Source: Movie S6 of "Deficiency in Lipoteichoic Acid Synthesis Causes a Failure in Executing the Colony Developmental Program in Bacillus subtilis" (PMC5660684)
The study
The authors film colonies of the soil bacterium B. subtilis growing from single founder cells on solid LB medium at 37°C, and ask which genes and which cells shape the earliest hours of colony building. Young colonies are chains of cells, typically arranged as a Y with three arms.

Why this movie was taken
It follows a cell lineage in a colony of strain GB181, the non-mutant background for this experiment, whose cells carry RplA fused to Dronpa, a photoactivatable fluorescent protein. Dronpa was first bleached in all cells, then reactivated by brief 405 nm light only in selected cells at the middle of a double-chained Y arm. Green marks the activated cells and their descendants; unselected cells may regain weak signal and were re-bleached when needed. Grey is transmitted light. Single panel, confocal microscope, 10x objective; stated interval 15 min over 2 h. No clock or scale bar is visible in the frames seen. The first frame shows no green, so it may precede activation.

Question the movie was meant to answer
Where in the colony do the descendants of the marked mid-arm cells end up over time?

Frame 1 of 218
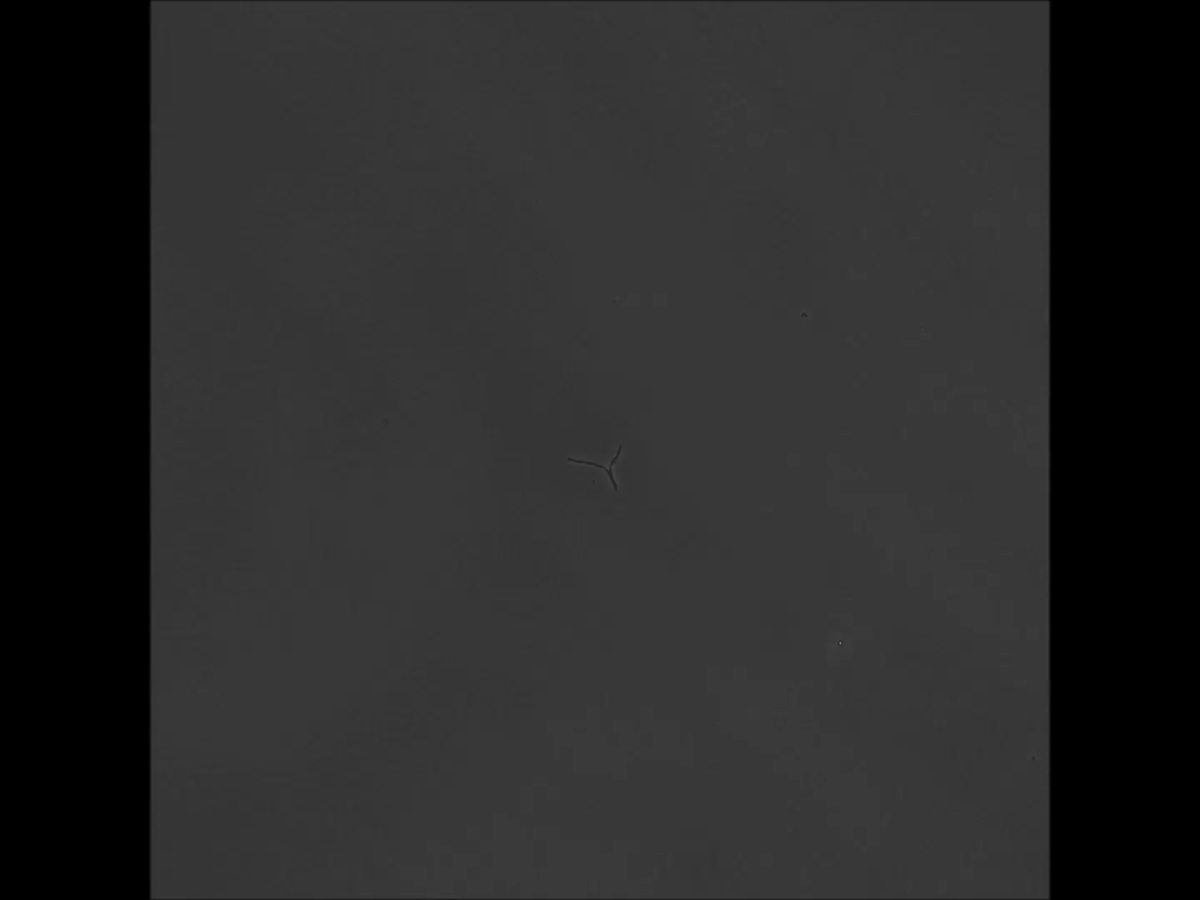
This young *B. subtilis* colony is a small community of rod-shaped cells that stay joined end to end as chains, because after septation the daughters' shared wall is not fully cut. In this species each rod lengthens by inserting new wall along its sides and then divides, so growth is spread along a chain. Cells mid-arm should therefore push their neighbours outward, and a chain held back by friction with the agar can bend, buckle or fold alongside itself.

Every cell makes Dronpa fused to RplA, ribosomal protein L1, so activated label should pass to daughters with their ribosomes, diluting as they grow. Newly made Dronpa matures fluorescent, which probably explains why unselected cells can regain signal. Marking mid-arm cells tests whether their descendants stay in place, spread along the arm or reach the colony edge.

At present the colony is at the three-armed Y stage, with one long, slightly bent arm and two shorter ones meeting at a single junction, and bare agar all around. One short arm looks thicker, perhaps from paired chains, though individual cells and septa are unresolved at this magnification. No Dronpa signal is visible, consistent with bleached cells before reactivation, so no lineage can be followed yet.

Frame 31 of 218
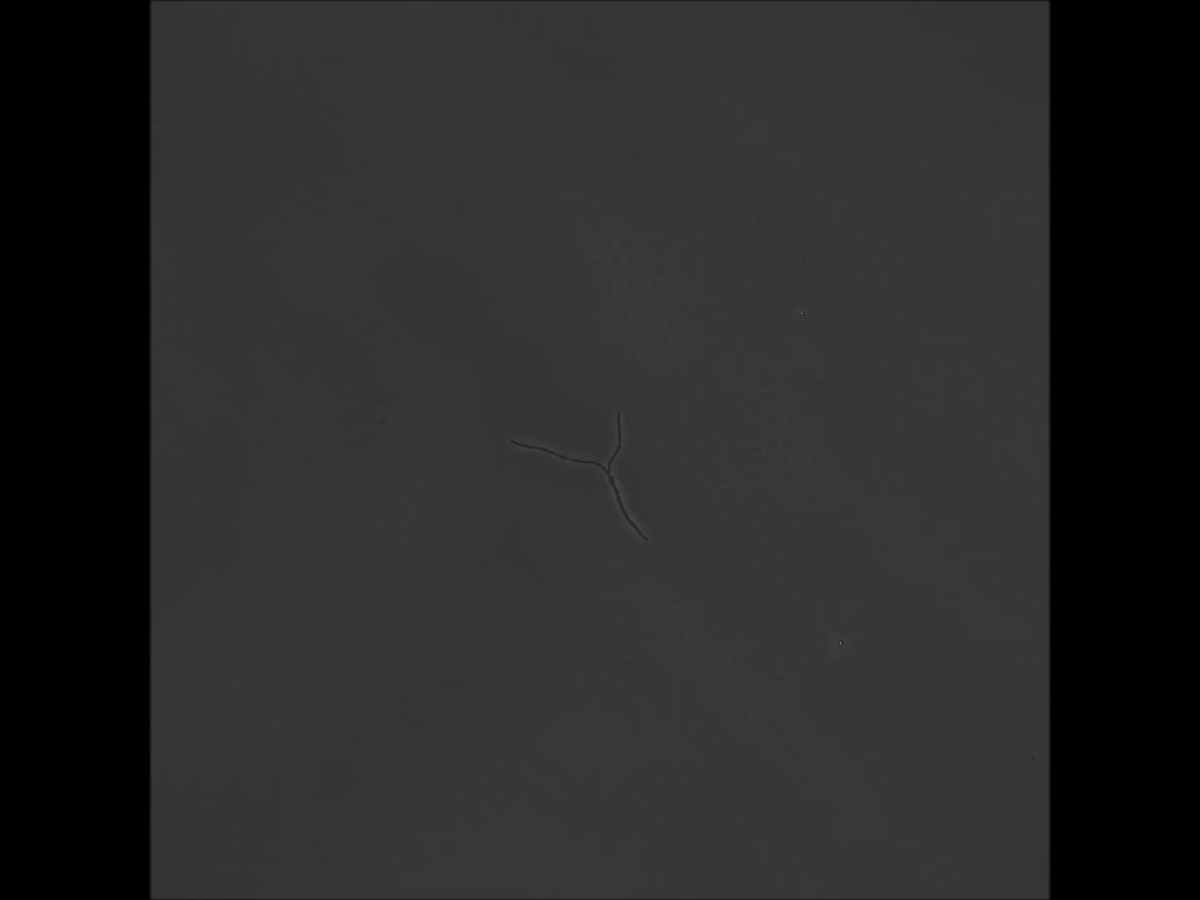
The colony is elongating fast: its chains have reached about 2.7 times their former total length, nearly one and a half doublings, as cells lengthen and their daughters stay linked. This is a single step between two acquired images, so the shape of the growth curve cannot be read. A doubling in roughly 10 min would be needed if the step were only the stated 15 min, so more time probably passed here.

The three tips have moved outward while the junction stayed put, and each arm still follows its old course, with new length extending beyond the former tip. Cells therefore probably slide lengthwise along their chain as inner cells grow, with friction still too low to cause obvious buckling. Growth only at the tips would give the same outline; marked cells are needed to separate the two.

The thicker arm lengthened most, nearly fourfold against about two and a half-fold for the others. If it holds two chains, growth in the single arms may feed cells through the junction into it, or one chain may slide past its partner so the tip becomes single. Dronpa signal is still absent from the colony, so these movements cannot yet be assigned to a lineage.

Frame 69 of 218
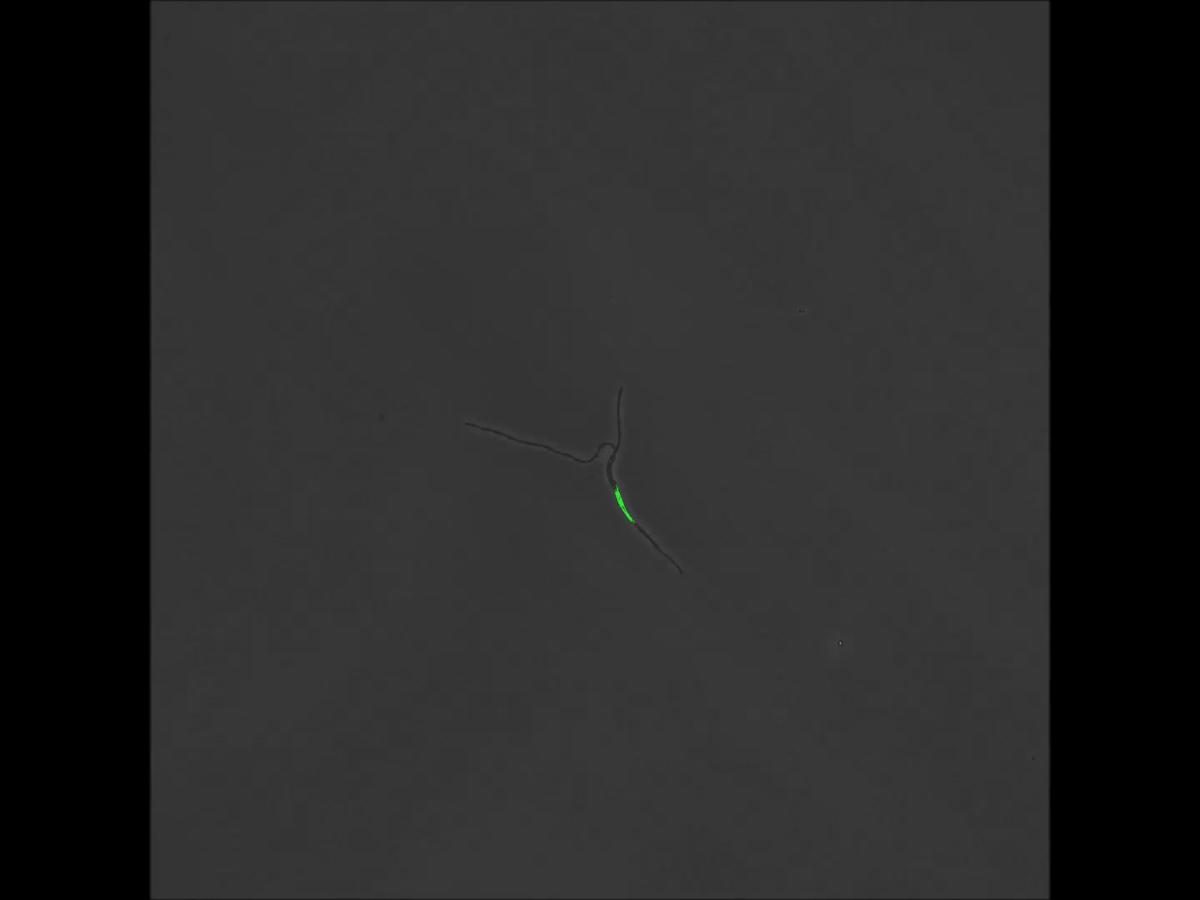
The paired cells at the middle of the thicker arm now carry activated Dronpa-RplA, in a sharply bounded stretch about a quarter of the arm's length, with unmarked cells on both sides. A dark seam splits the signal into two strands, supporting two chains side by side. The label appeared one image earlier, from about frame 46, and the marked cells have already grown since: their stretch is about a third longer, its inner edge still in place and its outer edge moved toward the tip. The unmarked cells between the mark and the tip lengthened by a similar factor, so mid-arm cells are clearly elongating and help to push the outer arm outward.

The colony's outline lengthened nearly 1.6-fold over the two imaging steps, and growth has begun to bend it. The long arm was only slightly curved when the label appeared. It has now buckled into an S-shaped loop beside the junction even though its tip moved outward, and the fork has shifted away from the paired arm into the line of the shortest arm. Growth only at the tips would not compress a chain's base, so interior cells must be elongating there too. Probably the paired chains push back through the fork faster than friction lets the long arm slide away. The junction is therefore no longer fixed, and friction now matters.

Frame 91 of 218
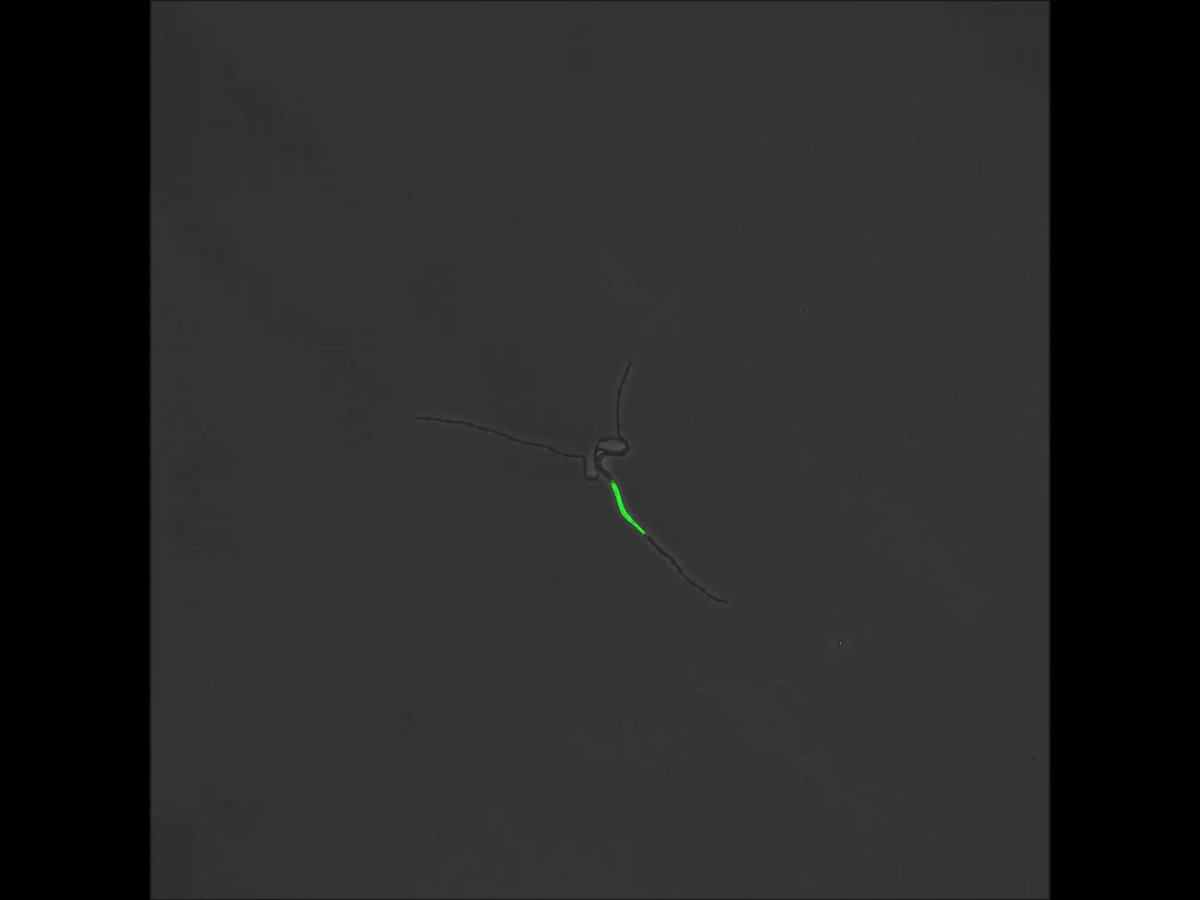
The marked mid-arm cells are elongating and pushing both ways along the arm. Their Dronpa-positive stretch is about 1.6 times longer, its outer edge has moved toward the tip and its inner edge has slipped back toward the fork. The unmarked cells between the mark and the tip lengthened by nearly the same factor, so growth is spread along the arm rather than confined to its tip. The descendants stay in one unbroken block behind unmarked cells, as expected while daughters remain linked in order. So far they have spread along the arm without reaching its end.

Inner cells have less freedom to move. The long arm's bend has tightened into a hairpin, and the chains by the fork have folded into a loop enclosing bare agar, while all three tips still advanced. Friction probably adds up along each arm, so compression is greatest near the centre and buckling starts there. The backward slip of the marked cells supports the earlier idea that the paired chains push into the fork.

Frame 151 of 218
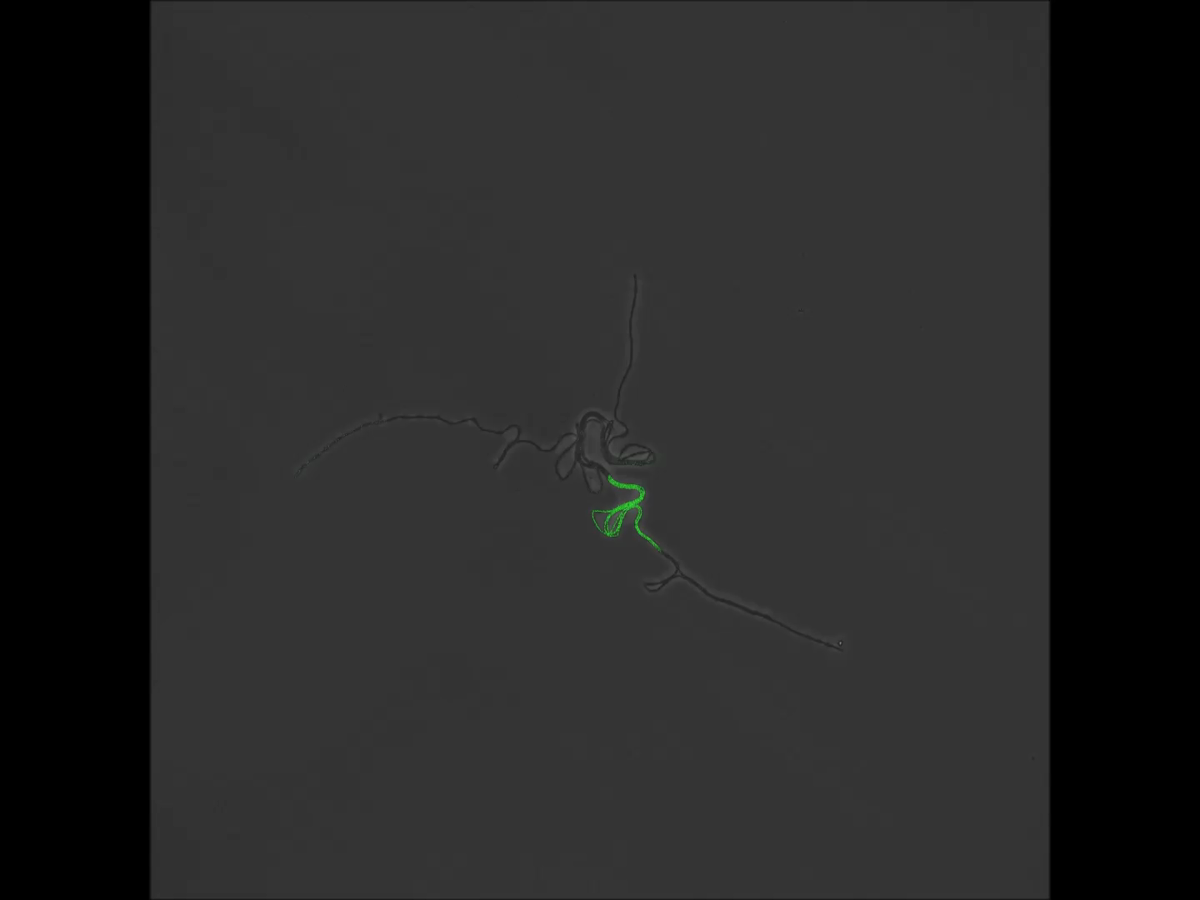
The marked mid-arm cells have kept growing, but most of the new length has gone sideways. Over two imaging steps their Dronpa-positive chains have come to cover three times the area and trace a path probably more than three times longer, while the ends of the block are only about 1.4 times farther apart. The excess first folded into an S-bend with one open loop, then into a fan of narrow loops over open agar. The inner edge has hardly moved, so the backward slip has stalled, perhaps jammed against the folded chains at the fork.

Buckling has spread outward from the centre, with smaller hairpins even among the unmarked outer cells and along the long arm. This fits friction building up over longer chains, while cells near the tips still slide freely and stay nearly straight. Marked descendants therefore widen the colony's middle, and unmarked cells still form the advancing tip.

The dimmer Dronpa signal could reflect dilution by growth, but this is uncertain: the same cells grew brighter between activation and frame 91 while their stretch doubled, so brightness is not comparable from image to image. Very faint signal also appears on a loop by the fork and along the outer end of the long arm. Both are separated from the block, and the arm end is far from it, so this is probably regained fluorescence rather than descendants.

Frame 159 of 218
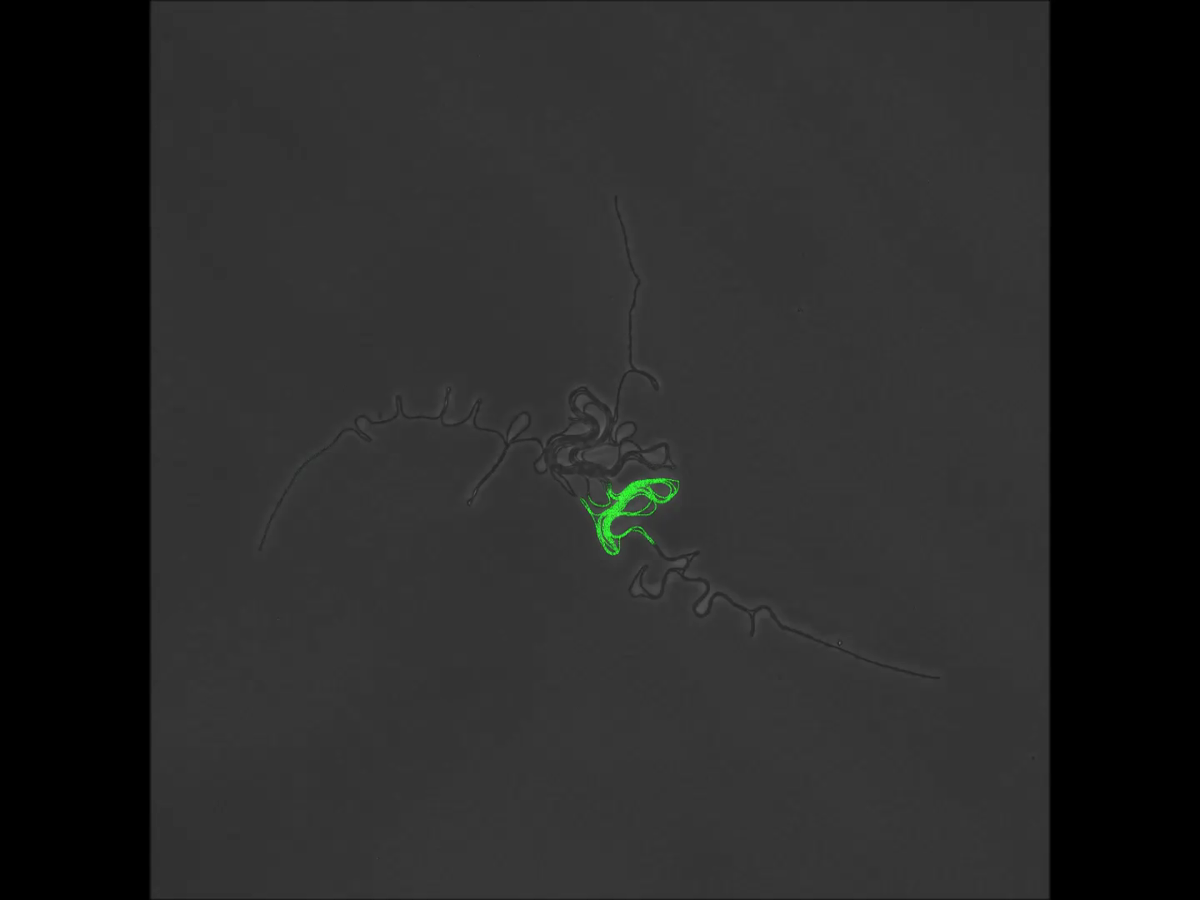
The marked mid-arm cells are still elongating, but their descendants are now crowding in place instead of spreading along the arm. In one imaging interval they have come to cover more than twice the area, yet the outer edge of their Dronpa-positive block has stopped advancing, even slipping slightly inward, and the middle of the block has scarcely moved. The unmarked cells beyond it lengthened and carried the tip much farther out. With both directions resisting, the loose S-bend and fan have refolded into a thick bundle of parallel chains with new loops, close against the folded fork. Marked chains probably slide and pack against one another as hairpins lengthen, the start of a multi-strand colony centre.

Near the fork, the block's single inner edge has split into separate marked-to-unmarked boundaries, so the paired chains have come apart there.

Narrow hairpins now stud the long arm and the unmarked outer stretch at intervals, extending the outward spread of buckling, while the tips stay nearly straight.

The stronger signal does not come from strand overlap alone, because isolated single strands are also about 1.6 times brighter. Renewed activation, newly made Dronpa or a display change could explain it, and the movie does not tell these apart. Faint fork signal has mostly gone, fitting re-bleached, unselected cells.

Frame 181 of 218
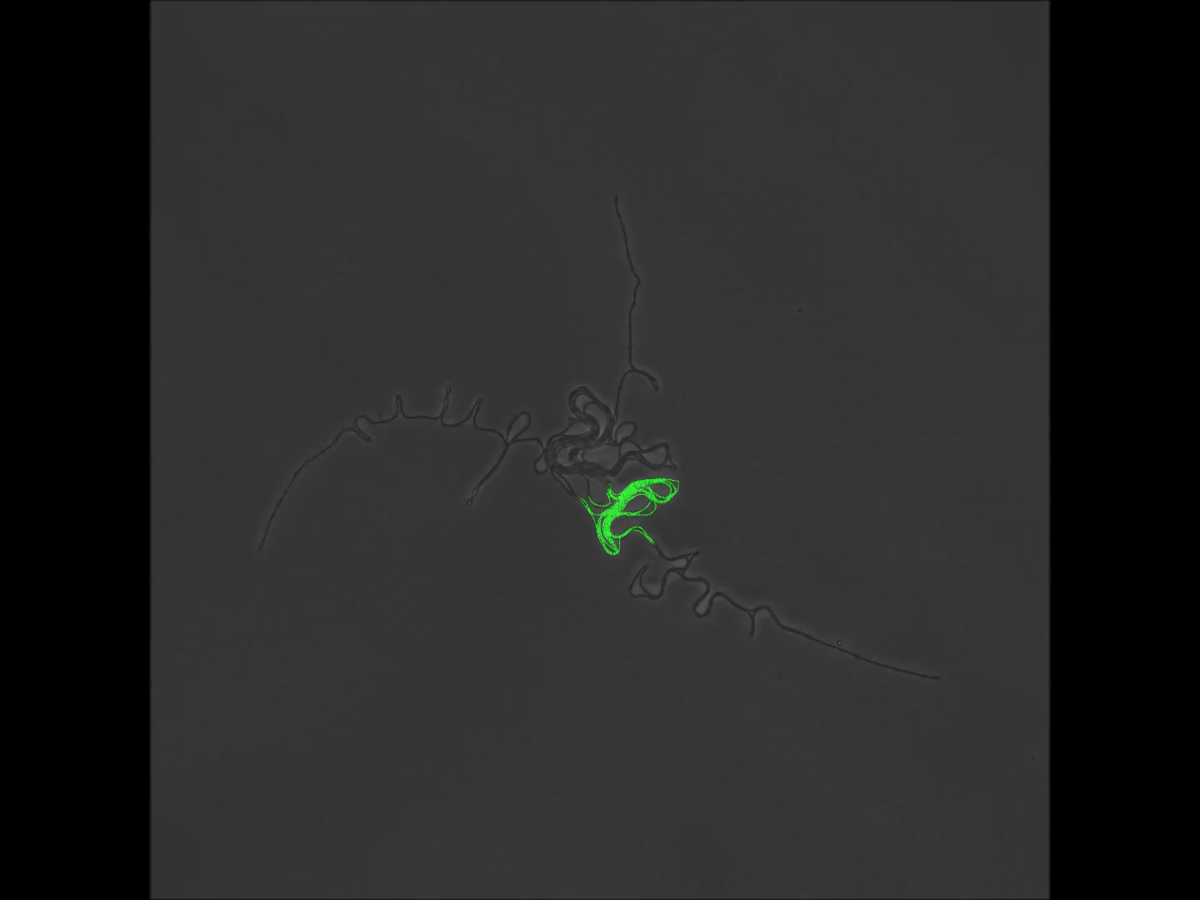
The colony did not visibly change over this interval. The marked mid-arm descendants keep the same folded bundle and the same boundaries with unmarked cells, and every hairpin and all three tips match the previous view.

This is almost certainly the same acquired time point held on screen, since images were taken only every 15 min, rather than a pause in growth. Crowding might slow cells in the packed centre, but it could not also stop the freely sliding tips, and live chains would not keep every fold in register. The stillness therefore says nothing about whether the marked cells have jammed or run short of nutrients. The lineage result so far stands: the descendants remain a contiguous, folded mass beside the colony centre, while unmarked cells occupy the outer arm and its tip.

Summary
*B. subtilis* rods lengthen and divide but stay linked, so growth anywhere in a chain pushes on its neighbours. The movie holds only eight acquired images, each shown for many frames, so playback frames are not even time steps. At the stated 15 min per image, frame 31 is about 15 min, 69 about 45 min, 91 about 60 min, 151 about 90 min and 159 about 105 min. The first step, a 2.7-fold growth, is too fast for 15 min, so it probably spans a longer gap. The colony outline grew more than 35-fold in all, about five doublings.

At first the three arms slid outward without obvious buckling. The mid-arm pair of chains carried activated Dronpa-RplA from about frame 46. By frame 69 the marked stretch was a third longer, its outer edge had moved toward the tip, and the long arm had buckled beside the junction. By frame 91 it had grown a further 1.6-fold, now in both directions. By frame 151 most new length was folding sideways, and by frame 159, one imaging interval later, the marked descendants formed a bundle of parallel chains beside the folded centre. Friction, accumulating inward from the free tips, probably drove this. The same image is then held to the end.

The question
Descendants of the marked mid-arm cells stay together and end up beside the colony centre. They first spread along their arm (frames 46 to 91), then fold into loops and parallel strands (frames 91 to 159). The middle of the marked mass stays almost where it was activated, while unmarked cells carry the arm's tip far away. The descendants thus become central mainly because the arm outgrows them and the folded centre expands to meet them, with a smaller backward slip of their inner edge. They widen the inner colony rather than advance the tip. In the companion movie of the same strain with tip cells marked, the label stays at the advancing tip as a smooth, unfolded stretch, the opposite fate.

The movie answers clearly for this lineage. It answers only partly for the general fate of mid-arm cells, because it shows one colony and one marked patch. Weak regained signal does not change this, since it lay apart from the block. Label brightness should not be read as dilution, because it rises and falls between images.

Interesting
1. Buckling starts at the junction and spreads outward, while tips stay nearly straight. Compression may build up with distance from a free end. I am confident of the pattern, moderately of the cause in this colony. In chains of another lab strain grown at 21°C, modelled uniform friction builds stress from tip to centre, and the length at buckling changes with agarose concentration (PMC6533293). Cutting an arm by laser, or adding surfactant, would test the idea here.

2. On the long arm, several narrow hairpins project to the same side with their legs close or pressed together (frame 159). Capillarity or matrix adhesion could zip them, turning single chains into new paired ones. This is tentative. Compare matrix mutants such as *eps* and *tapA*, and image at higher magnification.

3. The marked block keeps sharp boundaries with unmarked cells and sheds no visible marked fragments. Chain linkage may therefore preserve lineage order and limit mixing. I am fairly confident of this, although single escaping cells could be missed at 10x. Inducing cell separation, for example with LytF, should scatter the descendants if linkage is the cause.

